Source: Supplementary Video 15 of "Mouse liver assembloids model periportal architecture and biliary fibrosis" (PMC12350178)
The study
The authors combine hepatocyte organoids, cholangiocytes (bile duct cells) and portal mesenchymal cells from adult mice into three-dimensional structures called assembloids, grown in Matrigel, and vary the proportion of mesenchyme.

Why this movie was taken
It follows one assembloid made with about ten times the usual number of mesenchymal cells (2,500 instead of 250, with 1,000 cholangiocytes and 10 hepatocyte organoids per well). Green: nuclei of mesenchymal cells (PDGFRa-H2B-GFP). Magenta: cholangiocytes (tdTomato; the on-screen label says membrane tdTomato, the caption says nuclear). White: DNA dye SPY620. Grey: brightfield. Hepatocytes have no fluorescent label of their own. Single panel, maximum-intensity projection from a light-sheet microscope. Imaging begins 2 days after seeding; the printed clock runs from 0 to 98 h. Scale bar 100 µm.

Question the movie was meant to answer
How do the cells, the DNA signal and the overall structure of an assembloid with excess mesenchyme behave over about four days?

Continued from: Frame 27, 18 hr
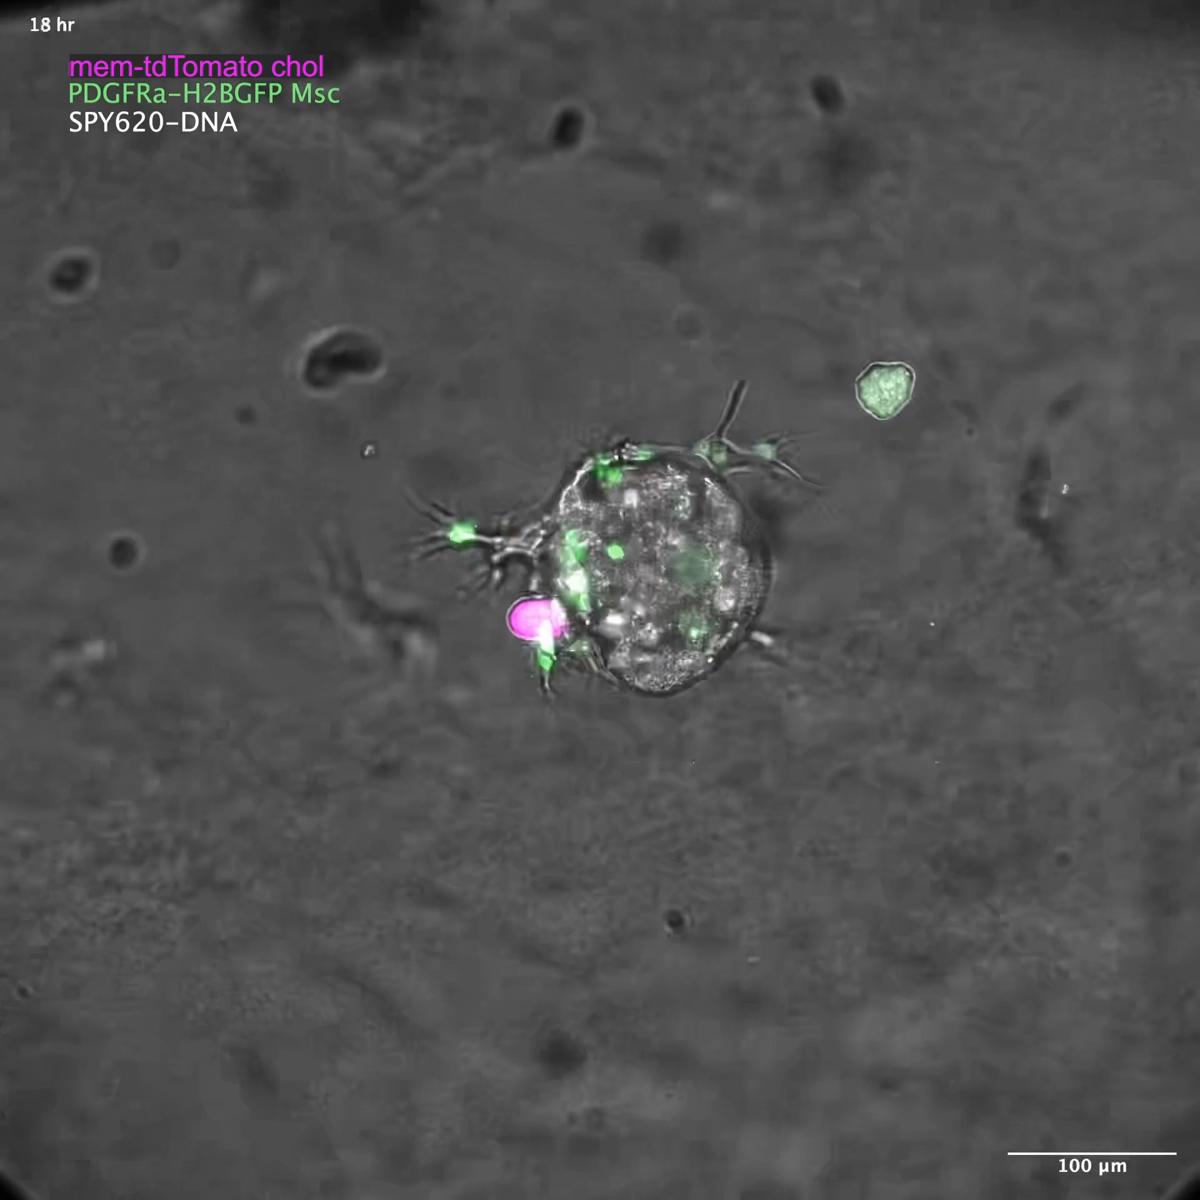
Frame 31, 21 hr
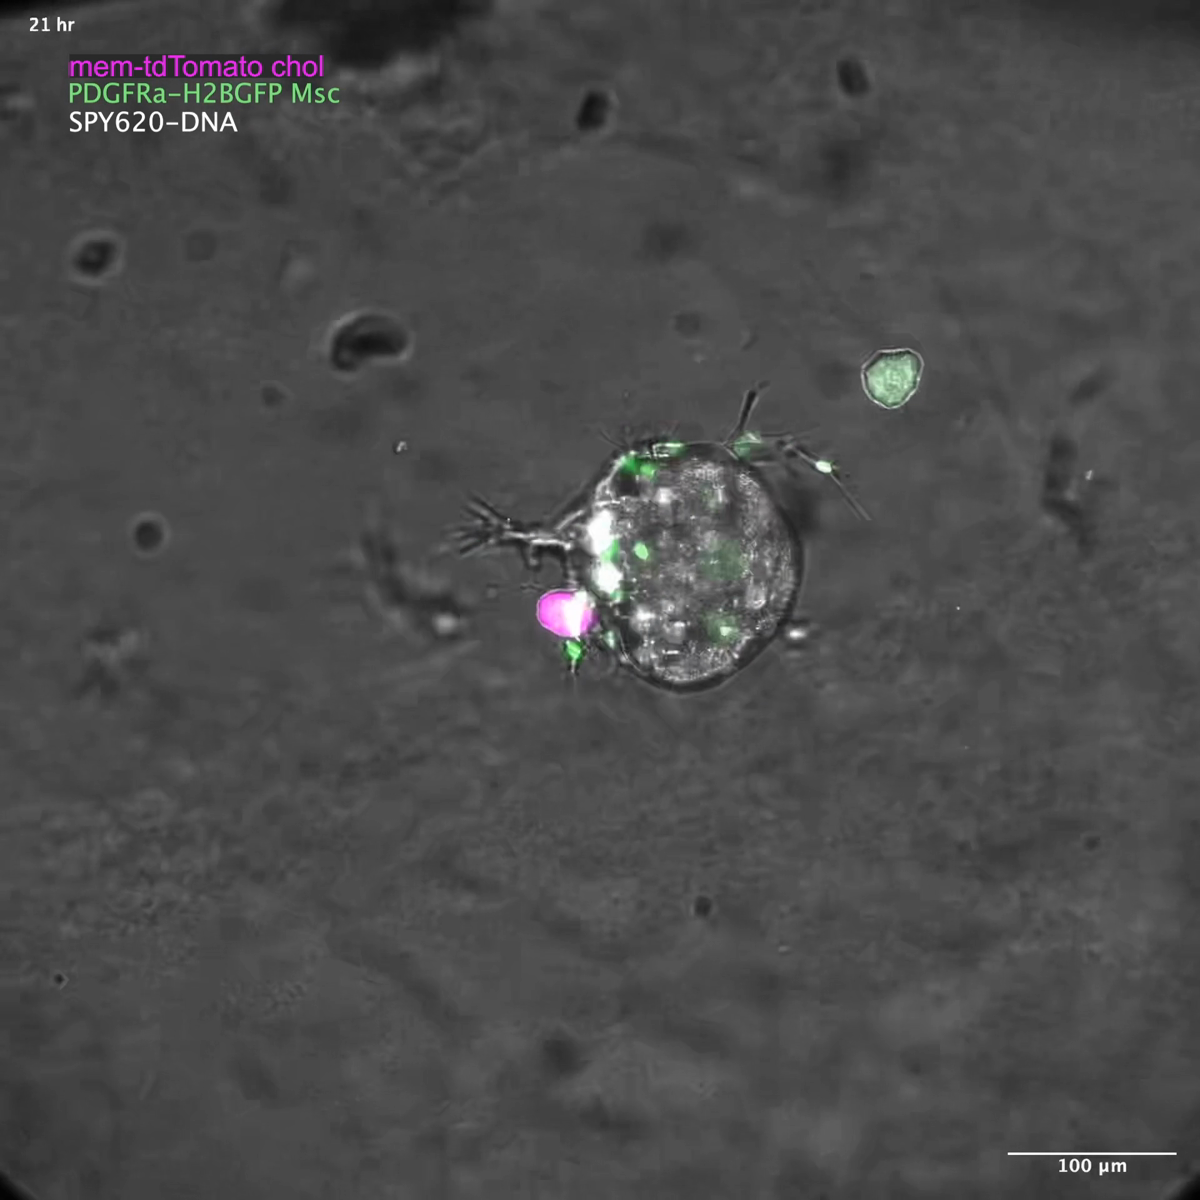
One mesenchymal cell is now leading the invasion while the nuclei behind it stay at the fork. The outer H2B-GFP nucleus moved about 20 µm along its arm, widening the gap to roughly 45 µm, and the outer fork has given way to one dominant process curving round the organoid. This looks like front-rear polarisation, with the nucleus pulled behind a chosen leading edge. That nucleus became compact and DNA-bright again by 19 to 20 h; squeezing through matrix probably explains this better than apoptosis, since the cell keeps extending.

The other invading front lost its visible nucleus between 19 and 20 h, yet its arms persist. The nucleus may have slid back or left the imaged depth, so that front's advance is uncertain.

Along the nearby flank, two DNA-bright masses intensified from 19 h and have persisted. That is long for ordinary mitosis, so condensed, dying nuclei or stacked cells are likelier. The cholangiocyte remains rounded and the organoid intact.

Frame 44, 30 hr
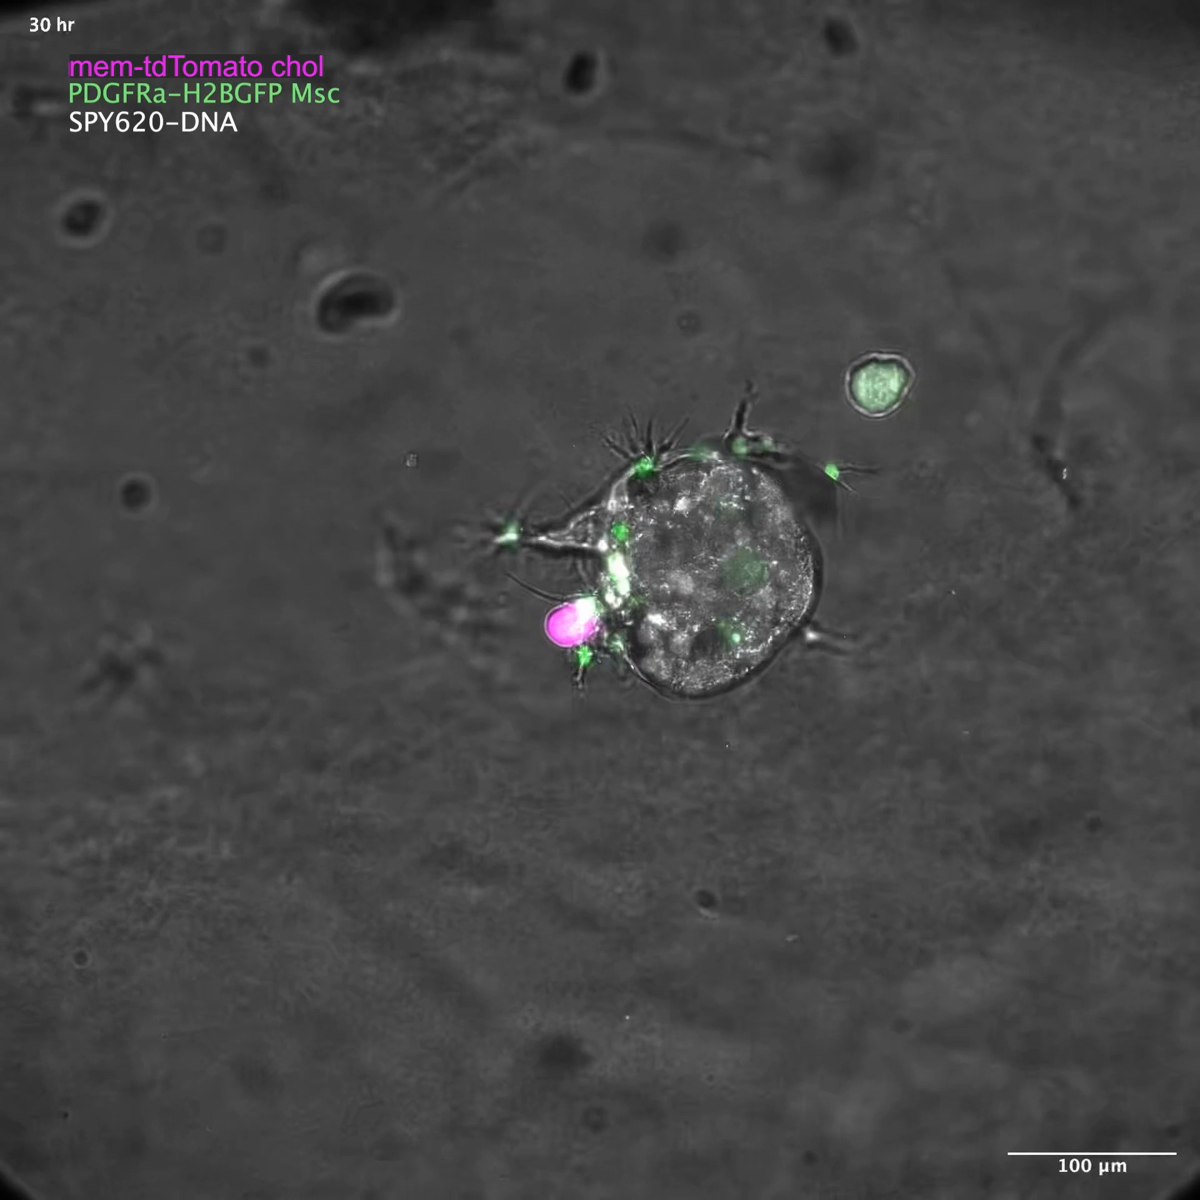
Mesenchymal cells now invade around more of the organoid, but by multiplying contacts with the gel rather than advancing. On the front beside the cholangiocyte, an H2B-GFP nucleus reappears far out on the strand by 25 h and stays there. A GFP-positive nucleus within the organoid's outline vanished in that same hour, which suggests the imaged depth shifted; the front's nucleus had therefore probably slipped out of view earlier instead of retreating, although a second cell could have moved in. The strand did not lengthen, yet its base broadened. Above it, a surface cell put out a fan of thin spikes by 27 to 30 h, and a long curved process now extends beside the cholangiocyte. These look like actin-rich protrusions probing matrix.

The outer leading cell has stalled: its long process shortened into a small fork, and its link to the cells at the old fork is no longer evident, weakening my earlier picture of a stable leader. The opposite-flank cell regained its arms, arguing against its death.

The persistent DNA-bright masses drew together into a smaller patch, without spreading damage. The organoid's outline holds, and the cholangiocyte remains rounded.

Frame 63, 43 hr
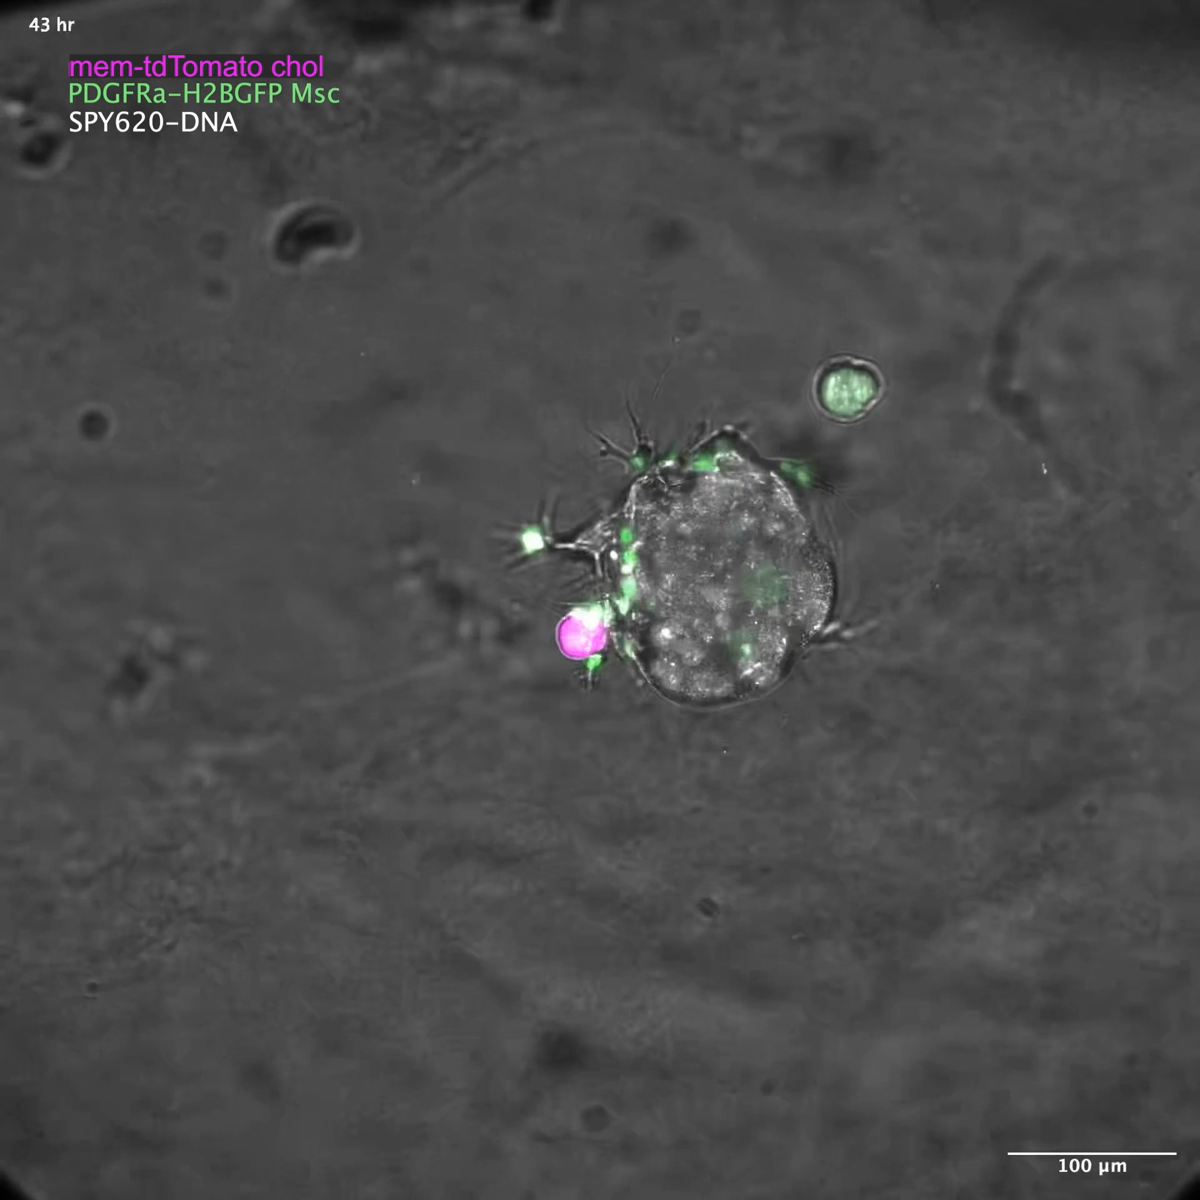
The mesenchymal cells are shifting from extending into the gel to pulling close to the organoid, whose smooth outline is beginning to yield. From about 36 h the hepatocyte surface bulges and dents near attached cells: it peaks beneath the upper cells, where the upright process has shortened, and notches beside the branched opposite-flank cell. Actomyosin tension is a likely cause, though local epithelial remodelling or rotation could contribute.

The outer leading cell dims at 35 h and is then gone from its forward position. An H2B-GFP nucleus now lies nearer the surface, which suggests retreat, but it is blurred and could be another cell. Beside the cholangiocyte, the front's nucleus has been compact and DNA-bright since about 35 h. That is long for normal mitosis, so mitotic arrest or early death is possible, although its spikes persist.

The flank's DNA-bright patch resolves into several H2B-GFP nuclei in a row, so my earlier suspicion of dying cells now looks weaker than crowding. The cholangiocyte stays rounded.

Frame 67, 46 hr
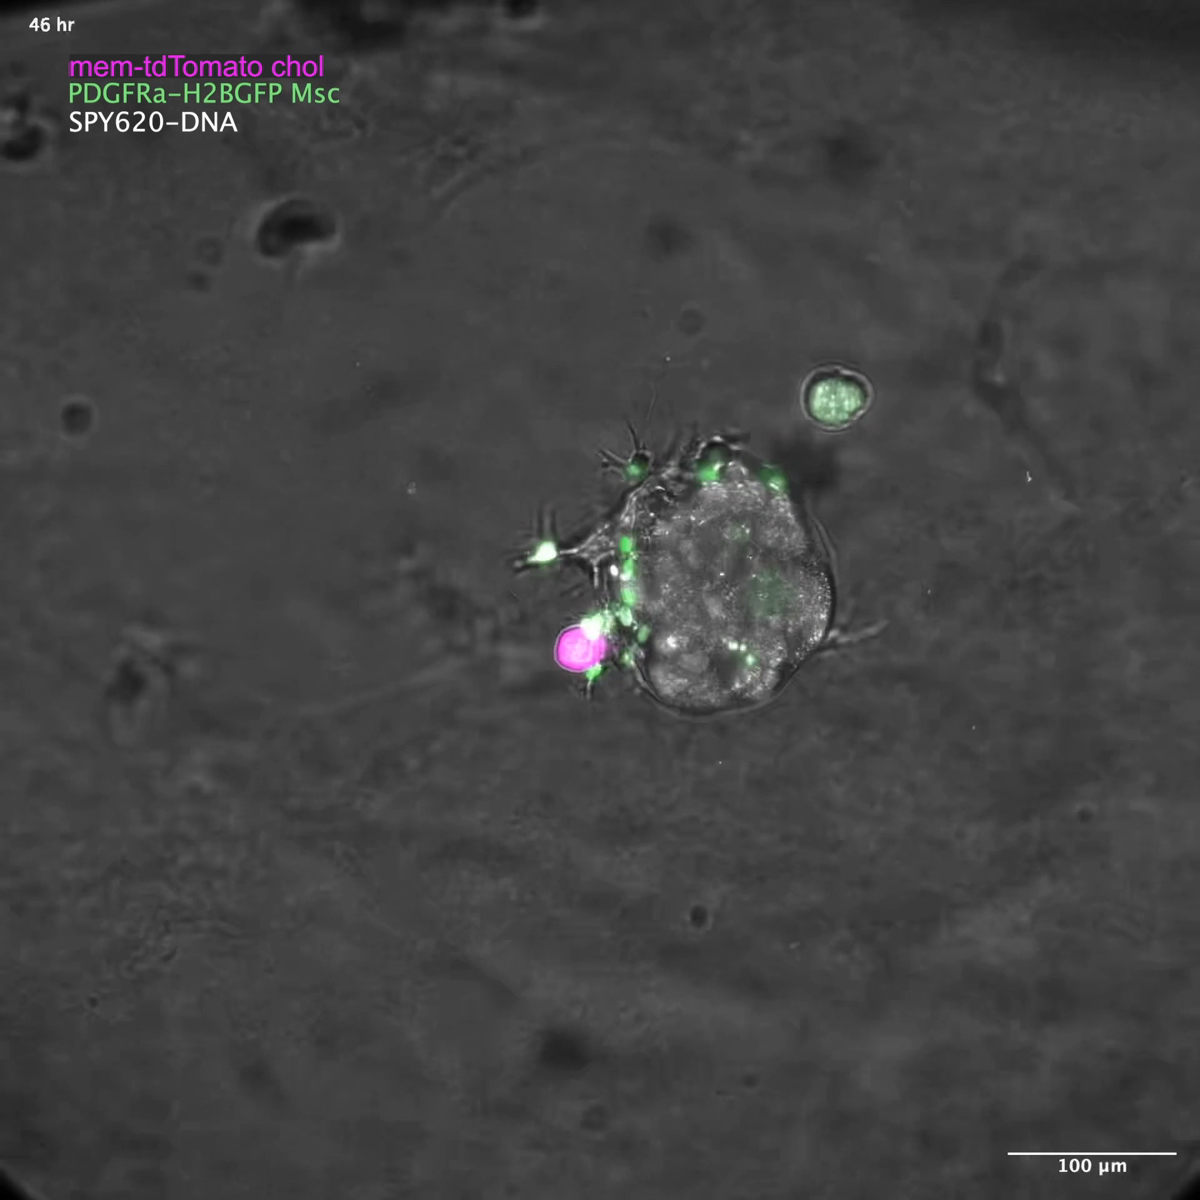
The mesenchymal cells continue to pull in toward the organoid, and the front beside the cholangiocyte is clearly shortening. Its H2B-GFP nucleus drew about 7 µm closer, and has changed from rounded to tapered while its outer spikes remain. This looks more like actomyosin tension on a still-anchored cell than mitotic arrest or a rounding, dying cell, although the nucleus stays unusually DNA-bright.

At the upper surface, another nucleus moved roughly 10 to 15 µm along the organoid toward its peak, mostly in the last hour, and the spiked cell nearby shortened its arms slightly. The peak itself is blunter and topped by a rounded body, so this cell may have relaxed or partly detached.

Near the cholangiocyte, an H2B-GFP nucleus has become distinct from the crowded row, probably through spreading over the hepatocytes. Within the organoid's lower part, one spot with DNA and GFP-channel signal has become a short row, perhaps a fragmenting nucleus or debris coming into view. The cholangiocyte remains unspread, and the organoid keeps its size.

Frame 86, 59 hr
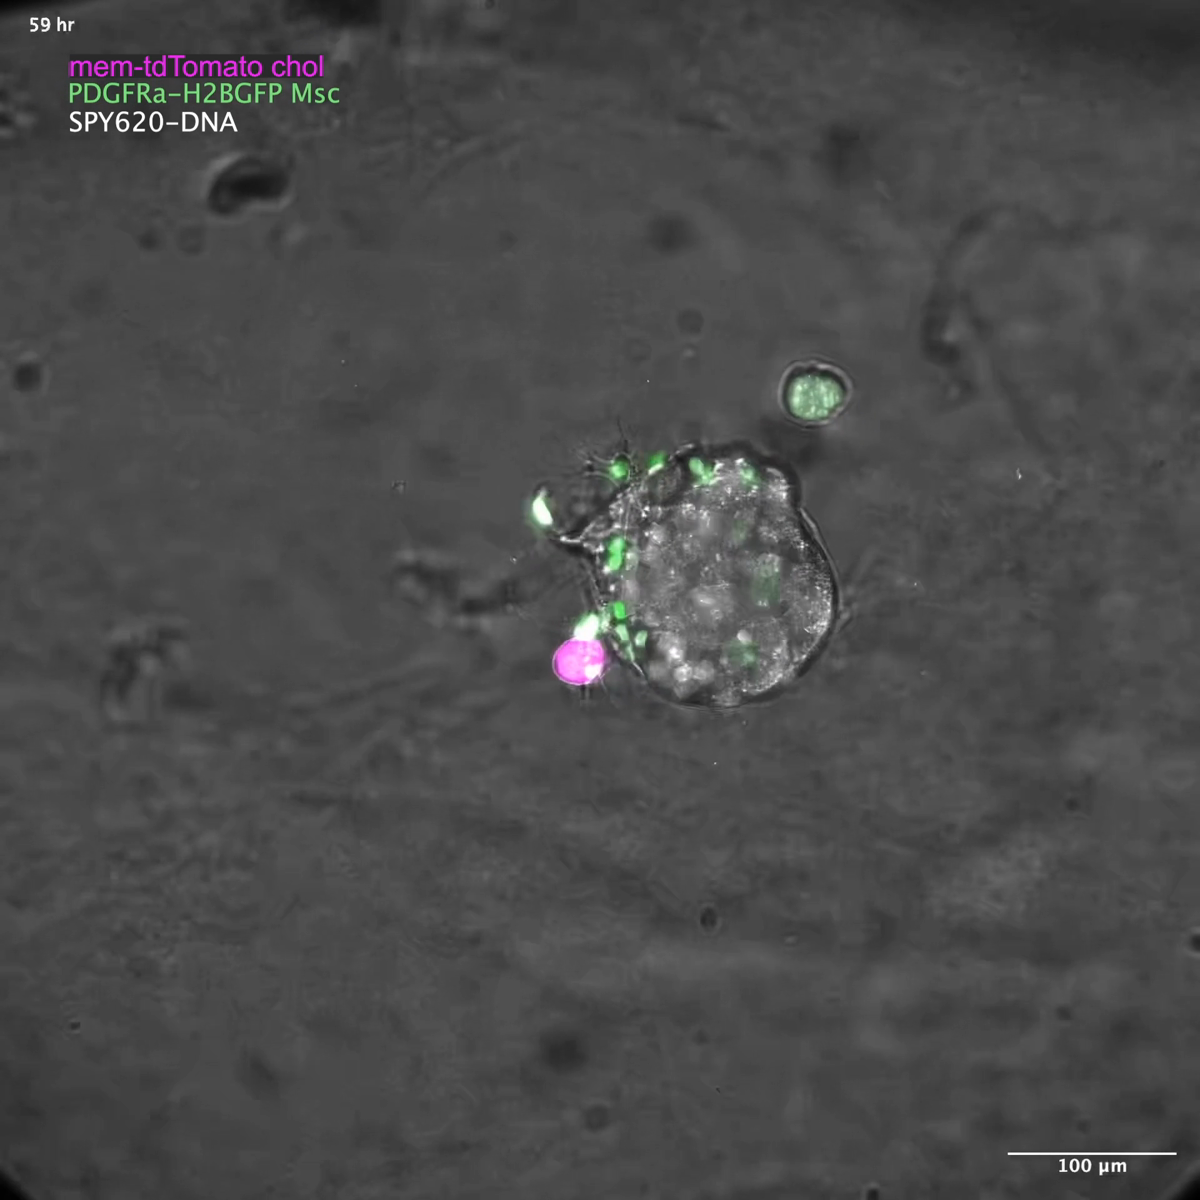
The mesenchymal cells are drawing in their outer processes and reorganising on the hepatocyte surface, while invasion into the gel does not advance. The front beside the cholangiocyte swung sideways rather than outward: from about 50 h its H2B-GFP nucleus stretched and moved roughly 25 µm toward the upper cells, and its spikes disappeared by 53 h while the stalk to the organoid remained. Probably its gel anchors released and tension pulled it round. The nucleus has stayed DNA-bright for over 20 h, so a stressed or failing cell remains possible. The opposite-flank arms faded over the same period.

An additional H2B-GFP nucleus appeared among the upper cells by 51 h. Division is possible, but without a visible mitotic figure, migration or rotation into view is equally plausible. The organoid's upper contour became broader and scalloped, as expected of local pulling or epithelial remodelling.

Beneath those upper cells, a hazy DNA-bright patch flared inside the organoid at 52 to 53 h, persisted to about 57 h and has nearly faded by 59 h. Some epithelial nuclei may have briefly taken up more dye, or come nearer the imaged depth. Bright DNA fragments lower down vanished by 53 h as rounder, pale nuclei became clearer, so a change in rotation or depth is likely, though debris clearance is possible. The cholangiocyte remains rounded.

